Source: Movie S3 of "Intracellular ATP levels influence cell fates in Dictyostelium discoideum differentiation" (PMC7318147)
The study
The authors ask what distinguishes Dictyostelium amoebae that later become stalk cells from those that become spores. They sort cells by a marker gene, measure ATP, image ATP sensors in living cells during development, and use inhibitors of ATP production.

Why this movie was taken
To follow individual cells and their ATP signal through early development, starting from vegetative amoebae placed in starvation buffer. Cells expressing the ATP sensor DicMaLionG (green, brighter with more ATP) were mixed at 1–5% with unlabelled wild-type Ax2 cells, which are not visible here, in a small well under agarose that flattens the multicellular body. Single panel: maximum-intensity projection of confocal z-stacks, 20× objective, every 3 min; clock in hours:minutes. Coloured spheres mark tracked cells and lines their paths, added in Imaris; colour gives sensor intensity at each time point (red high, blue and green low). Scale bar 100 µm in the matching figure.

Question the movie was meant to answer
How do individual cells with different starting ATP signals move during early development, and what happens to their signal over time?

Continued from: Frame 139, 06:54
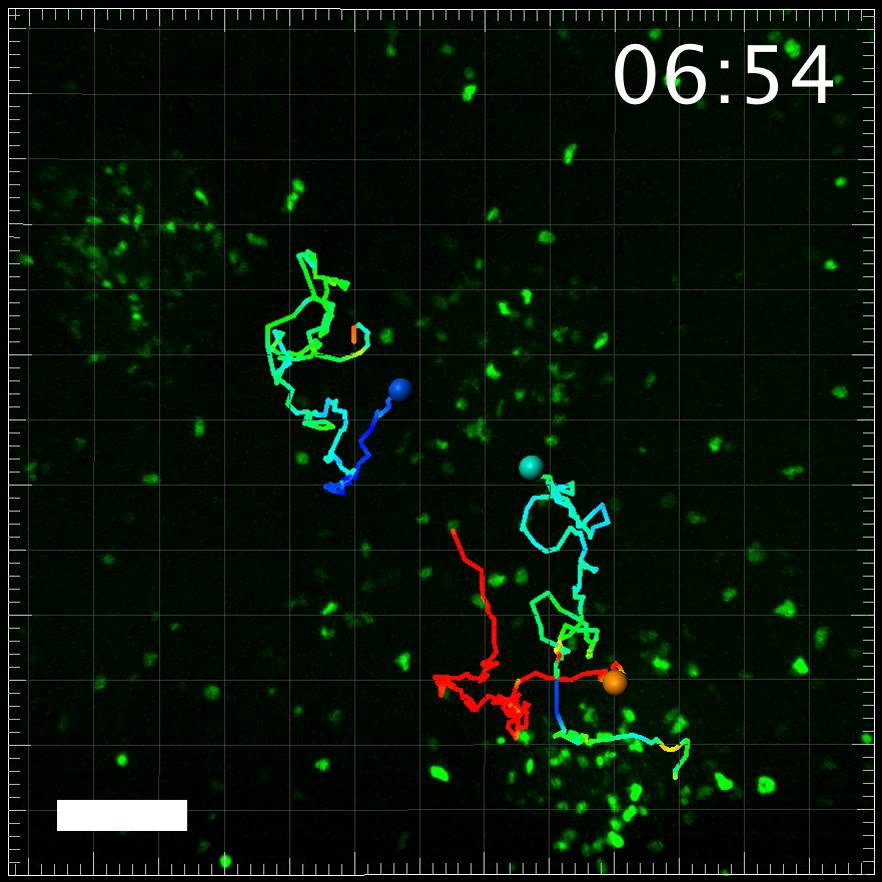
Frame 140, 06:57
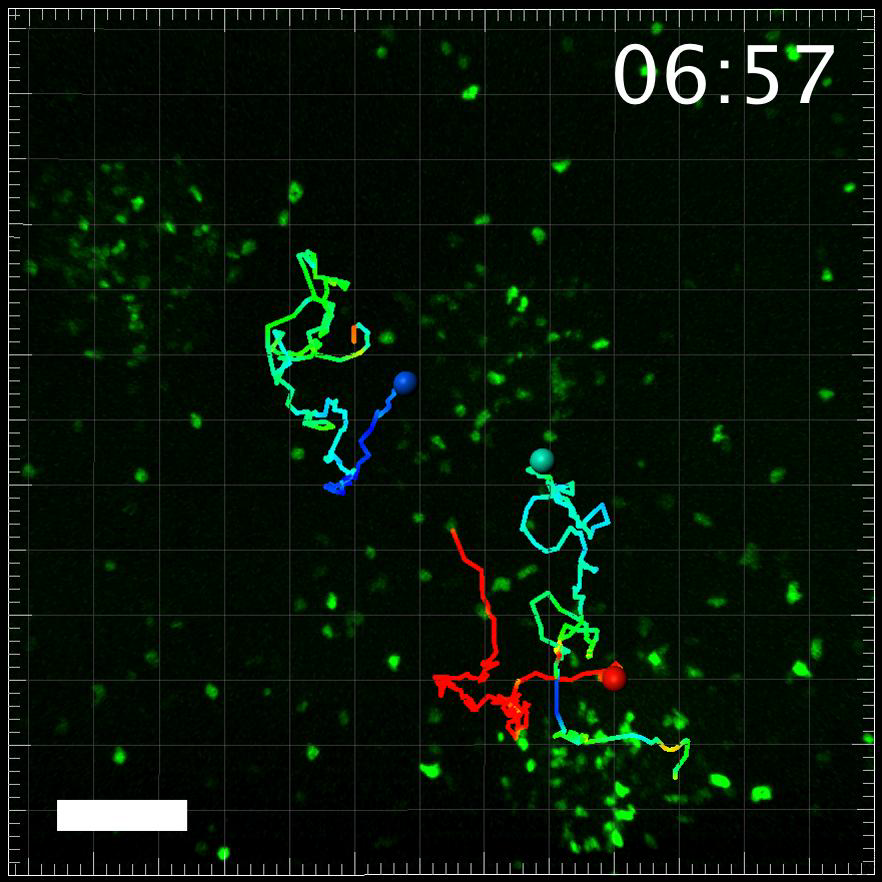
The first cell's signal returns to the top of the scale while it shifts only about 4 µm, so the dip that began around 06:33 was reversible and not a lasting loss of ATP or sensor. Recovery with almost no travel suggests that supply caught up with some demand other than crawling, or that a thinned cell became compact again at the edge of its patch. It does not suggest a metabolic switch tied to joining the group.

The two lower-signal cells keep edging toward the loose central patch. The second advances about 7 µm, still low, and the third about 10 µm after turning back from a sidestep, still low-intermediate. Their continued approach fits emerging chemotaxis, but steps this small over 3 minutes could still be random crawling. The patches persist without visible change. The far one is now round, about 200 µm across and sharply bounded, so it is probably a loose early mound filled mostly by unlabelled cells. The absence of visible streams is weak evidence when so few cells carry the sensor.

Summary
Starvation pushes *Dictyostelium* from solitary feeding toward multicellular life. In other work, cAMP relay guides this gathering, while mitochondria fuel crawling and biosynthesis from the cell's reserves. For about 4.5 h here, labelled amoebae explored singly: they turned, stalled and made brief contacts without sustained streams. Their DicMaLionG signals changed on separate schedules. The first cell stayed near the top of the scale, with brief dips at 02:51 and 05:27 and a longer one from 06:33 to 06:54. The second fell from fairly high by 00:06, hovered between low and intermediate, then reached the bottom by 05:27. The third fluctuated most, from the bottom at 01:51 to the top at 02:06, then settled around low to low-intermediate after 04:00.

Labelled cells then collected in patches one after another: a patch far from the tracked cells from about 04:36, one near the first cell around 05:30, and a looser central one around 06:27. The first cell crawled to the edge of the nearby patch, and by 06:57 the other two were approaching the central one. cAMP-guided chemotaxis probably explains this gathering. By the end the far patch was about 200 µm across, close to the size of the mound that opens the companion movie of later development, so it is probably an early mound. No streams were visible, but sparse labelling could hide them.

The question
Partly answered. All three cells crawled irregularly at first and later moved toward patches, so neither a high nor a low signal prevented movement. Speed did not consistently predict signal: its weak correlation with signal was positive in the second cell and negative in the third. The highest-signal cell essentially kept its level (00:00, 02:45, 06:57). The fairly high and intermediate starters both ended lower (04:12, 06:57), after reversible swings. Starting rank was therefore only partly preserved: the second and third cells exchanged places.

In the companion control, the sensor dims over roughly 4–10 minutes after oligomycin blocks mitochondrial ATP synthesis, while untreated cells keep their differences. The sensor can therefore report changes on this time scale. Still, three chosen cells cannot establish a population rule. An intensity-only sensor mixes ATP with expression, thickness and overlap, and saturation may hide changes in the first cell. The third cell tended to look brighter with a labelled neighbour close by, so overlap probably adds to some of its peaks. No prestalk or prespore fate is visible.

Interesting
Patches form roughly where labelled cells were already relatively numerous by 01:12–02:45, although a loose row of cells near the third cell's starting point lasted over an hour and then broke up by 03:00. Local density might favour cAMP relay, as a model of centre formation predicts (PMC6408547). Confidence is low to moderate, because most cells are unlabelled. Labelling all nuclei, imaging a cAMP reporter and seeding controlled densities would test this.

The far patch loses its brightest cells as it matures: strongly labelled ones fall from about 9–11 at 5 h to 6 near the end while its total count stays high. Its typical cell is then no dimmer than scattered cells, and the patch near the first cell keeps brighter ones. Patches might differ in ATP, but confidence is low, since depth, scattering and expression could produce the same pattern. A ratiometric ATP sensor, or a co-expressed reference fluorophore, with population tracking would separate these.

Several signal falls precede movement or occur during stalls, notably in the second cell around 04:03 and its lasting fall after 05:18. ATP use other than crawling, or reduced mitochondrial supply, could dominate. I am fairly confident of the timing in these tracks, but not of the cause. Volume-corrected ATP imaging with mitochondrial-potential dyes, and mild actin or respiration inhibition, would test it.

